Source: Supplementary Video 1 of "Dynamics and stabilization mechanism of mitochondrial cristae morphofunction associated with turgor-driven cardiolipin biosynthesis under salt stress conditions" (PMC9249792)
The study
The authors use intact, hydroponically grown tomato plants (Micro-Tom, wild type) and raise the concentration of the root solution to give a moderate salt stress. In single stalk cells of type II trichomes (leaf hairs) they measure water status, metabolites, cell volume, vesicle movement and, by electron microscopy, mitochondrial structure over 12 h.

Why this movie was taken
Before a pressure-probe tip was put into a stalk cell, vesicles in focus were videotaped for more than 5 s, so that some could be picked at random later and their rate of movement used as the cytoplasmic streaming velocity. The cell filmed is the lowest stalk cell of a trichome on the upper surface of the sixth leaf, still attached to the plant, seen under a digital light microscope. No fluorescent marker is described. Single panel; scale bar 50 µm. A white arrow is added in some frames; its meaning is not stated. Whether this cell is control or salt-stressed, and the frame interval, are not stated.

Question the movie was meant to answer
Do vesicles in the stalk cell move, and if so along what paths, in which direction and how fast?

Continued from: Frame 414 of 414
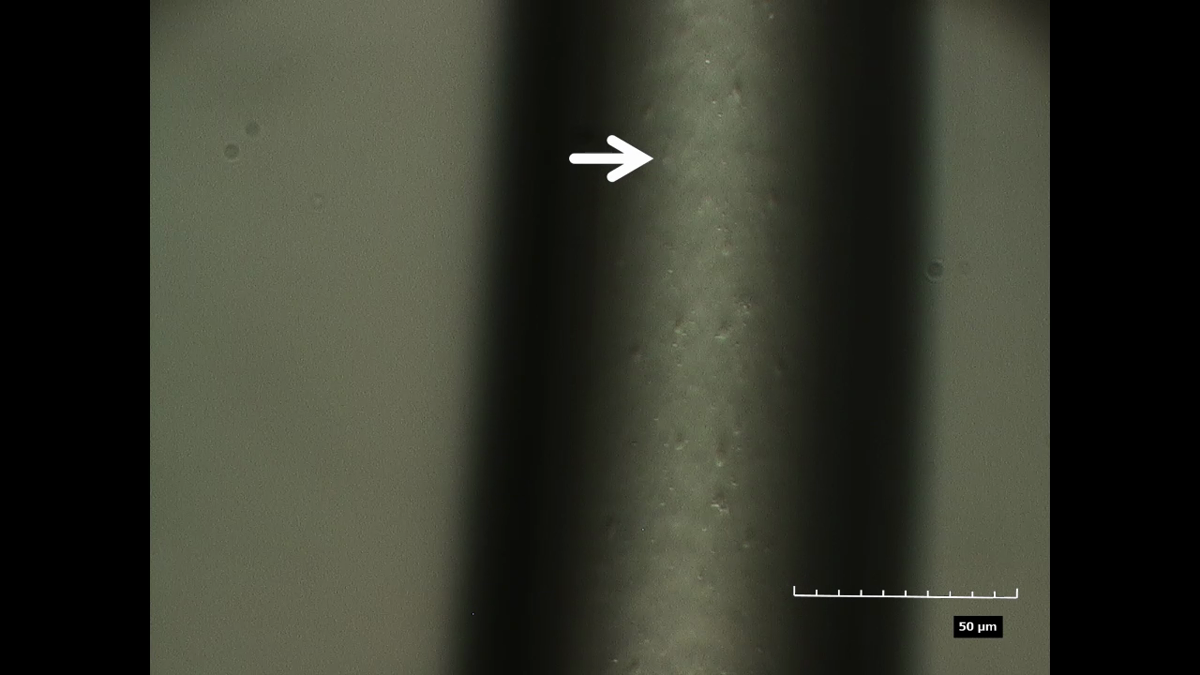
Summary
This basal trichome stalk cell, about 96–106 µm wide, streams throughout the movie. Small vesicles travel along it in several lengthwise lanes, often several in file, and past bodies that do not move. In other plant cells myosin XI hauls such cargo along actin bundles, and cytosol is dragged along; motors and tracks are not labelled here.

The arrow first marks the leader of one file, already moving before the arrow appears. It passes a fixed body at about frame 102, runs at about 0.3 µm per frame around frames 122–145 and nearer 0.2 later, hesitates beside a dark-edged body at about 214–222, and nearly halts beside a bright speck by about 282, some 38 µm on. A follower then overtakes it and runs about 20 µm farther. The arrow glides on smoothly through this change, covering 64 µm in all, so it is not one vesicle's track.

One larger cluster body creeps about 6 µm the same way by frame 211, then rests.

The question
Yes, vesicles move. Clear runs follow gently curved lengthwise lanes, and all the fast ones go the same way, toward the narrower end and so probably toward the trichome tip. No fast movement was found in the opposite direction in the readable strip. Running vesicles typically move at about 0.2 µm per frame, up to nearly 0.3, or about 5–6 µm/s if the movie plays at 30 frames per second. The frame interval is not stated, so the true speed is unsettled. Return traffic may lie at other depths or on the dark flanks. One cell of unstated treatment says nothing about salt.

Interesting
Vesicles in the same file run, halt and creep within a few micrometres of each other. I am fairly sure of this. It argues against a uniform current and suggests individual motor engagement or tethering, so a velocity taken from moving vesicles alone would miss changes in how often they stop. Tracking many vesicles on the original timed video, with actin labelled, would separate run speed from stopping.

The lanes run lengthwise, yet actin in type II basal cells was reported as mostly transverse or oblique when young and spiral later (PMC6812842). Lengthwise bundles in older cells, or strands across the vacuole, could explain this; the cause is a guess. Imaging actin and vesicles together would decide.

Many bodies stay still. They could be anchored organelles or deposits and bumps on the outer wall. Their stillness is firm, their location is not; focal stacks with membrane and lipid dyes would tell.

